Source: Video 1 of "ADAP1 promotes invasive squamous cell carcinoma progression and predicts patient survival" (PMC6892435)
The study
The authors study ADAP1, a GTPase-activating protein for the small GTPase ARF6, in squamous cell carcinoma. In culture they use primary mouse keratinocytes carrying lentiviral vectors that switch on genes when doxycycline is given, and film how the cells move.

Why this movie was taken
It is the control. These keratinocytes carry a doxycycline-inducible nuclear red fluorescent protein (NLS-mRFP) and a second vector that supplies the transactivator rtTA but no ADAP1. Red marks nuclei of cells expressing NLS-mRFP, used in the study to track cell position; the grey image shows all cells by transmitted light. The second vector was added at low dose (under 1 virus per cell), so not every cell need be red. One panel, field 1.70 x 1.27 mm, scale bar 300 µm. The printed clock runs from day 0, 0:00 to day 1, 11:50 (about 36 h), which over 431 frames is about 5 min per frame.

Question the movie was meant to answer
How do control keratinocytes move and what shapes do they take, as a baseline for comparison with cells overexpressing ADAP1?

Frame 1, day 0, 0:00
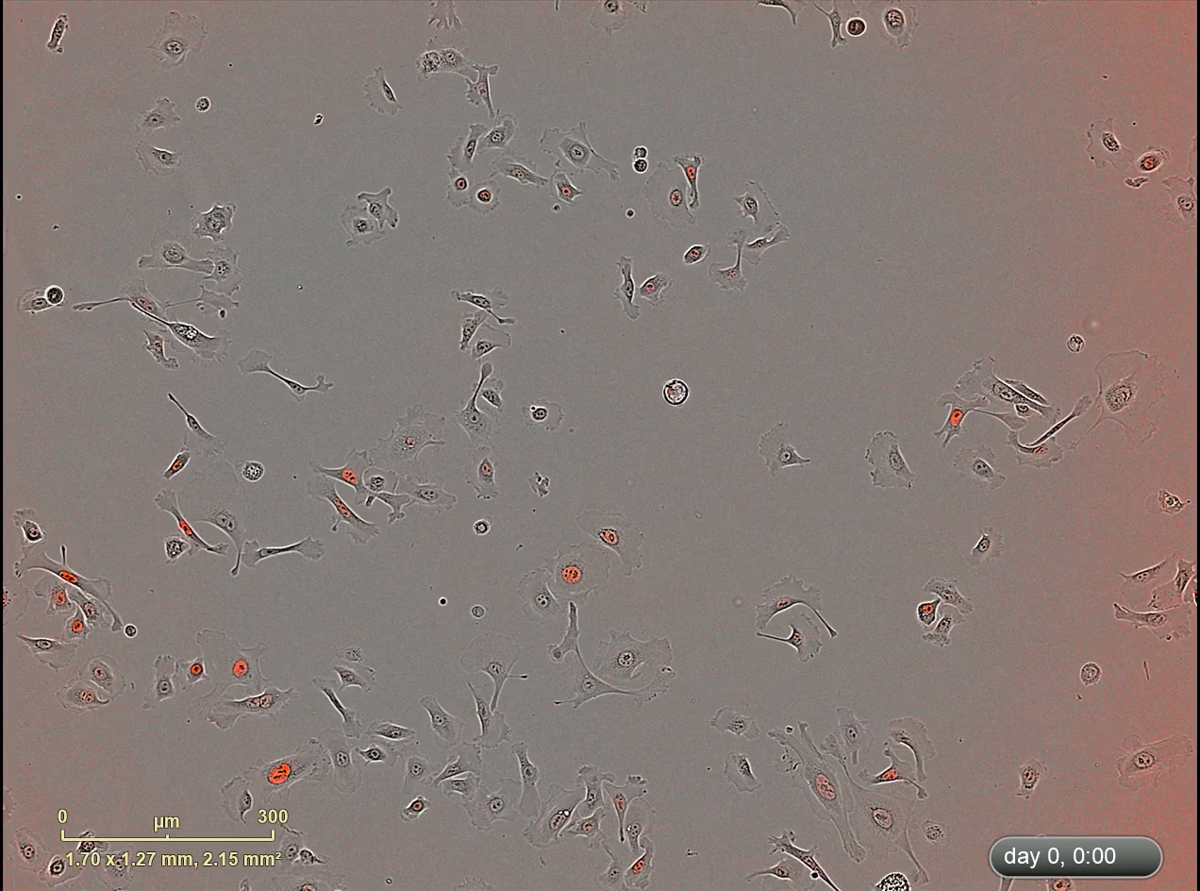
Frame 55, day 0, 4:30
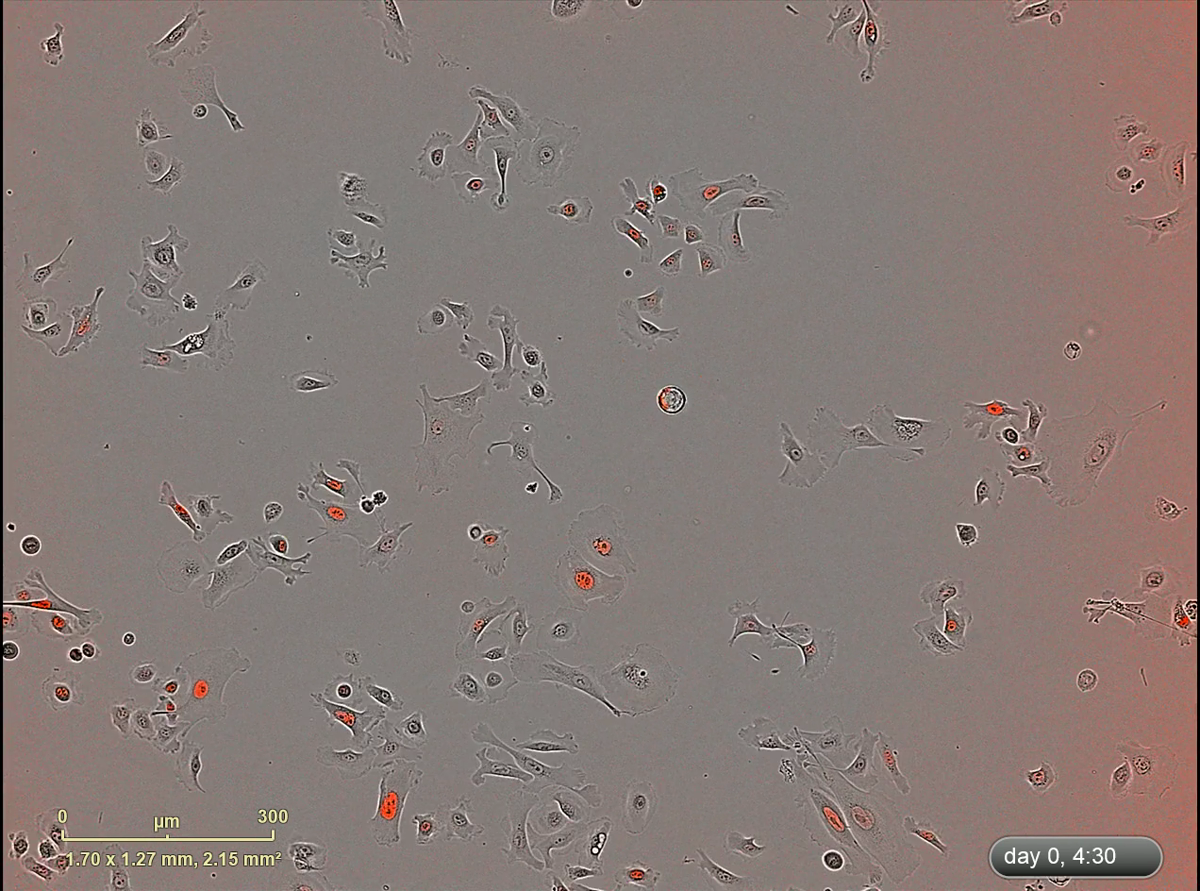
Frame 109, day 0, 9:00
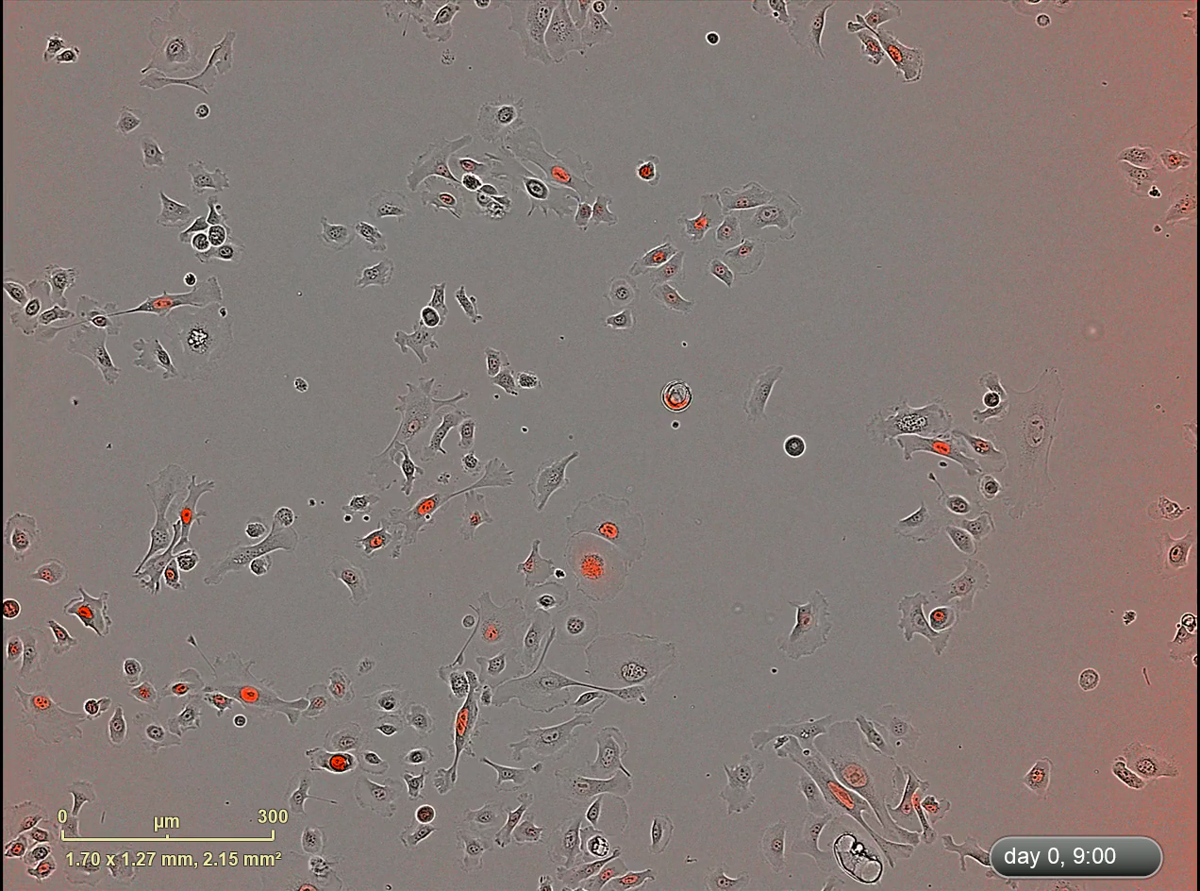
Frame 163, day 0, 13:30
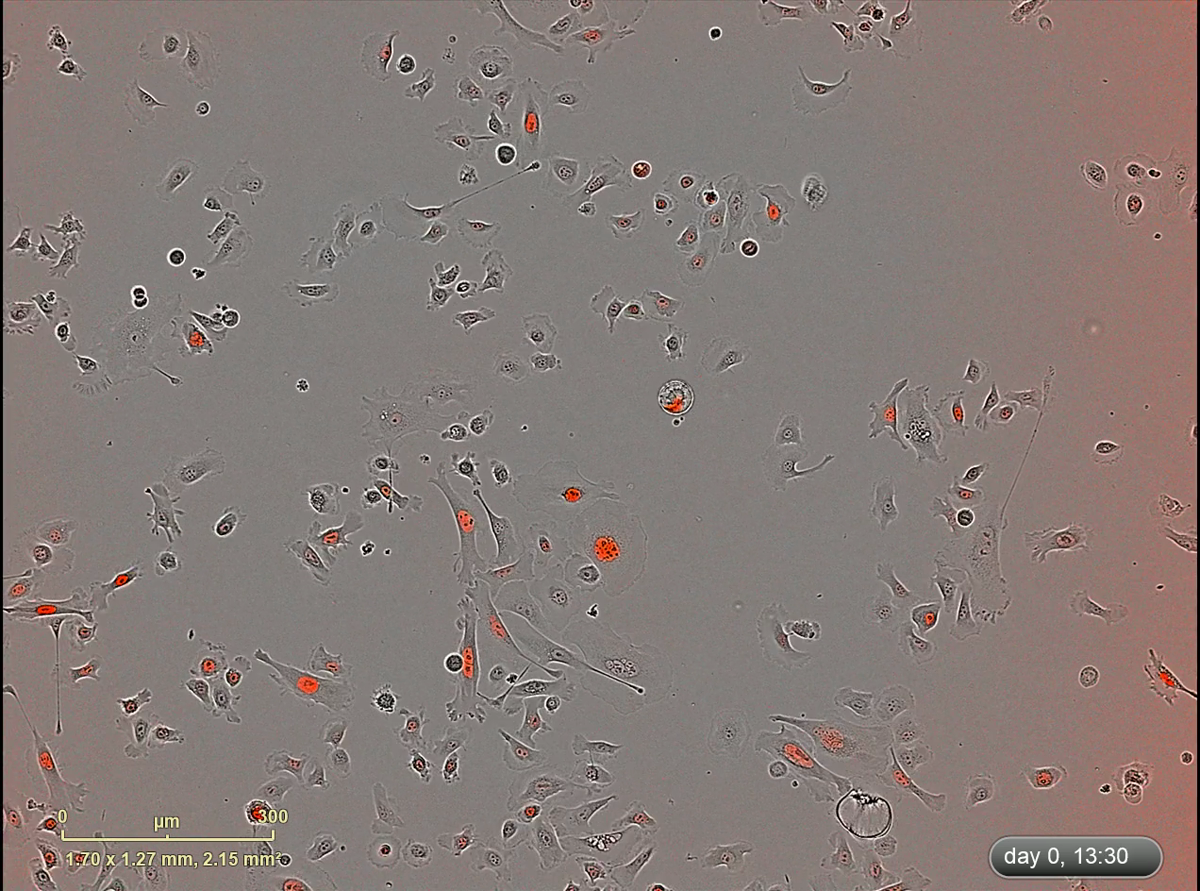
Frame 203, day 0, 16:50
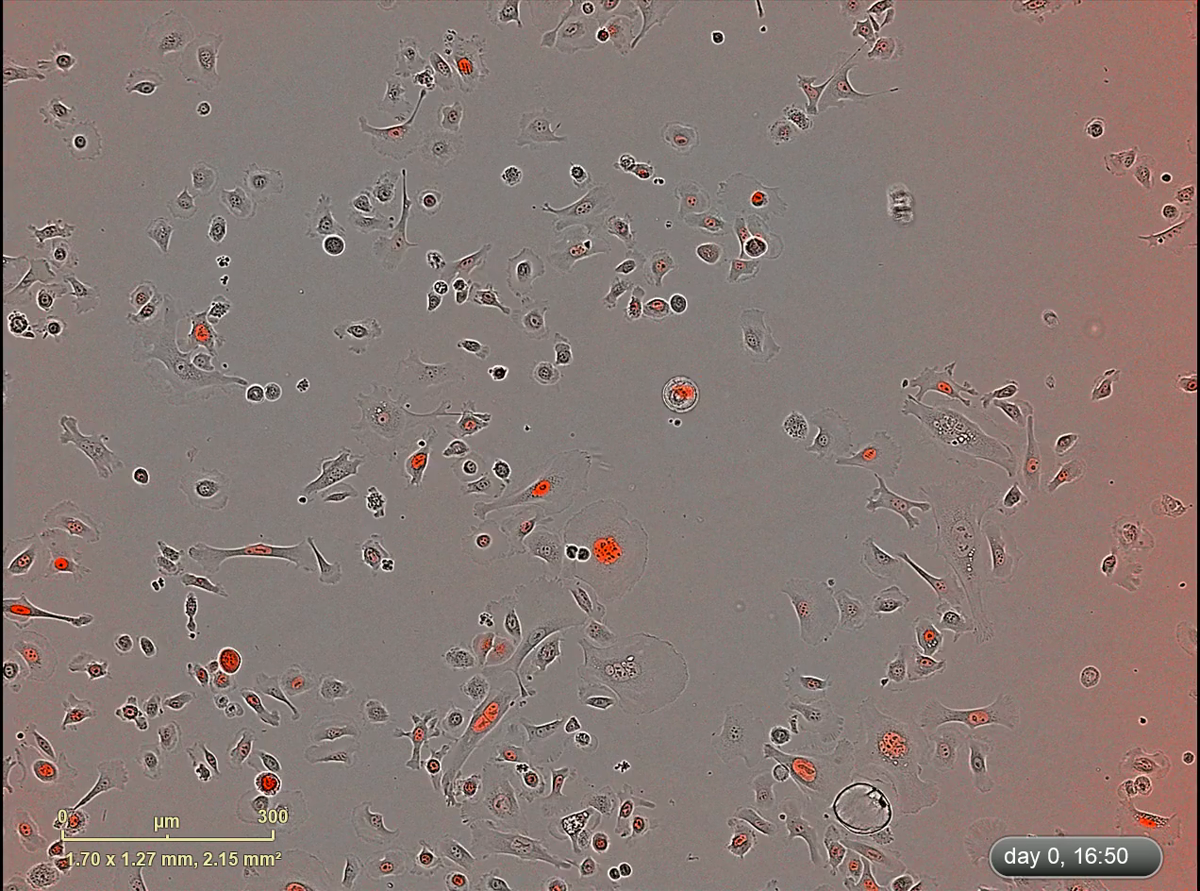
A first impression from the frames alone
A third giant cell probably failed mitosis near 2:00, before the two failures already described. Seen: at 1:00 a broad flat cell with one visible nucleus lies here. At 2:00 the same place holds one large dense ball. At 3:00 there is an irregular, respreading cell with a refractile spot. By 4:05 there is one very large flat cell with a mottled, vesicle-like nucleus. It is traceable as one giant to the end and is not round in any later sheet. The notes call it a giant unlabelled cell but give no origin. Inference: it slipped out of mitosis or its cytokinesis regressed, and the mottled nucleus reflects many small re-formed nuclei. The reporter was not needed to see it, so failed division would not be confined to bright NLS-mRFP cells. The link rests on roughly hourly sampling, so a different round cell could have drifted in.

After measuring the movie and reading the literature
A skin cell splits halfway, then re-merges
A flat mouse skin cell rounded up, began to part into two lobes with a dark mass in each, then within about an hour became one large cell with a many-lobed nucleus; one other cell of five examined closely clearly did the same.

Two tests that would settle this cannot be run: no DNA marker shows that the two masses are chromatin, and no membrane marker shows whether the bridge stayed open. A failure rate was attempted and not obtained.

The first reader guessed from hourly stills that a flat cell below the central giant entered mitosis and failed to divide. The five-minute frames bear this out for this one cell. It retracts in place between frames 20 and 22 and stays a dense ball until frame 32, about 55 minutes. Nothing drifts in; the neighbouring flat cell is separate and stays spread.

At frame 33 the ball flattens with two dark masses and a bright cleft. Two lobes spread; at frames 43-46 the cleft fades and the outlines join. By frame 60 there is one cluster of small lobes, and the cell is single and spread in all later samples. A normal mitosis nearby separates clearly.

Furrow regression fits better than slippage, because two masses and a partition are seen. Against it, cell area was flat across the event and nuclear area rose weakly if at all, so doubling is inferred. The round phase was somewhat longer than the median but below the 75th percentile of a mixed set. The many lobes could point to faulty segregation or to slippage.

The reporter argument needs care. The cell looked grey at the time, but red rises between frames 200 and 240 and onward, so it carries the reporter. Bright red was not needed for failure; absence of the reporter was not tested.

Of five Video 1 cells stepped through, and chosen rather than sampled, two clearly merged after two lobes or daughters: this one, and one at (916,422) that looked grey by eye to frame 130. Two ended as one lobed cell without clear separation of two nuclear masses: the central giant and one at (986,549). One divided normally. In the ADAP1 movie many-lobed flat cells are present, but the one candidate stepped through divided, so repetition there was not found.

The paper does not mention this in the passages, figure or supplement searched. It belongs to a known class: blocked cytokinesis makes keratinocytes large and multinucleate, and hepatocytes regress furrows after normally timed mitosis. What is left is an example in a control culture, with an unusually lobed outcome and no known cause. Counts per mitotic entry with nuclear and membrane markers, with and without doxycycline and virus, would be the next step.

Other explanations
(1) Mitotic slippage without anaphase: for, many lobes, and an abstract linking widespread nuclear deformation to slippage only (PMC13672370); against, two masses with a cleft and two spreading lobes and no long arrest; about 10%. (2) Complete division followed by fusion of sisters: for, two lobes before merging; against, continuity regained within 10-13 frames and no separation seen. A reopened thin bridge and true fusion cannot be told apart in grey images; about 7%. (3) A different ball drifting in: excluded by the stepped frames. (4) Death: against, the cell stays spread in samples to frame 431. (5) Overlap with the neighbour mistaken for a partition: its own nucleus and edge are separately visible; about 3%. Possible causes (neighbour's lamella lying against or under the ball at frames 24-37; doxycycline, virus, light, culture ageing, the refractile ball in the cleft) are all untested.

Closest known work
Nearest in cell type, opened in passages: PMC7370216. Blocking cytokinesis in human keratinocytes gives frequent binucleate, larger, polyploid, differentiating cells; mouse Plk1 loss gives bi- or multinucleate ones. Nearest in sequence, opened in passages: PMC11090133. Human hepatocytes form a furrow with normal timing, then regress it 0.5-2.5 h later, in 5-8% of M phases, giving binucleate cells. What is left as new: only a frame-by-frame example in untreated-with-inhibitor control mouse keratinocytes with a many-lobed rather than two-nucleus outcome; the mechanism class is known. Not opened, search openings only: PMC3004957, PMC13672370, PMC13147676.

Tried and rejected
Failure rate per mitosis: attempted and not obtained; of 633 tracks a random montage of 42 contained debris, vacuolated and dying cells, and outcomes were not scored. Large-cell montage of 45 in V1 was used only to find candidates. Nuclear masks leak after frame 100 and were dropped. The V2 candidate from the montage proved on closer stepping to form two separate cells at 288-298. First detection script printed nothing and was rewritten. The claim that reporter is irrelevant was dropped: the focal cell carries it.

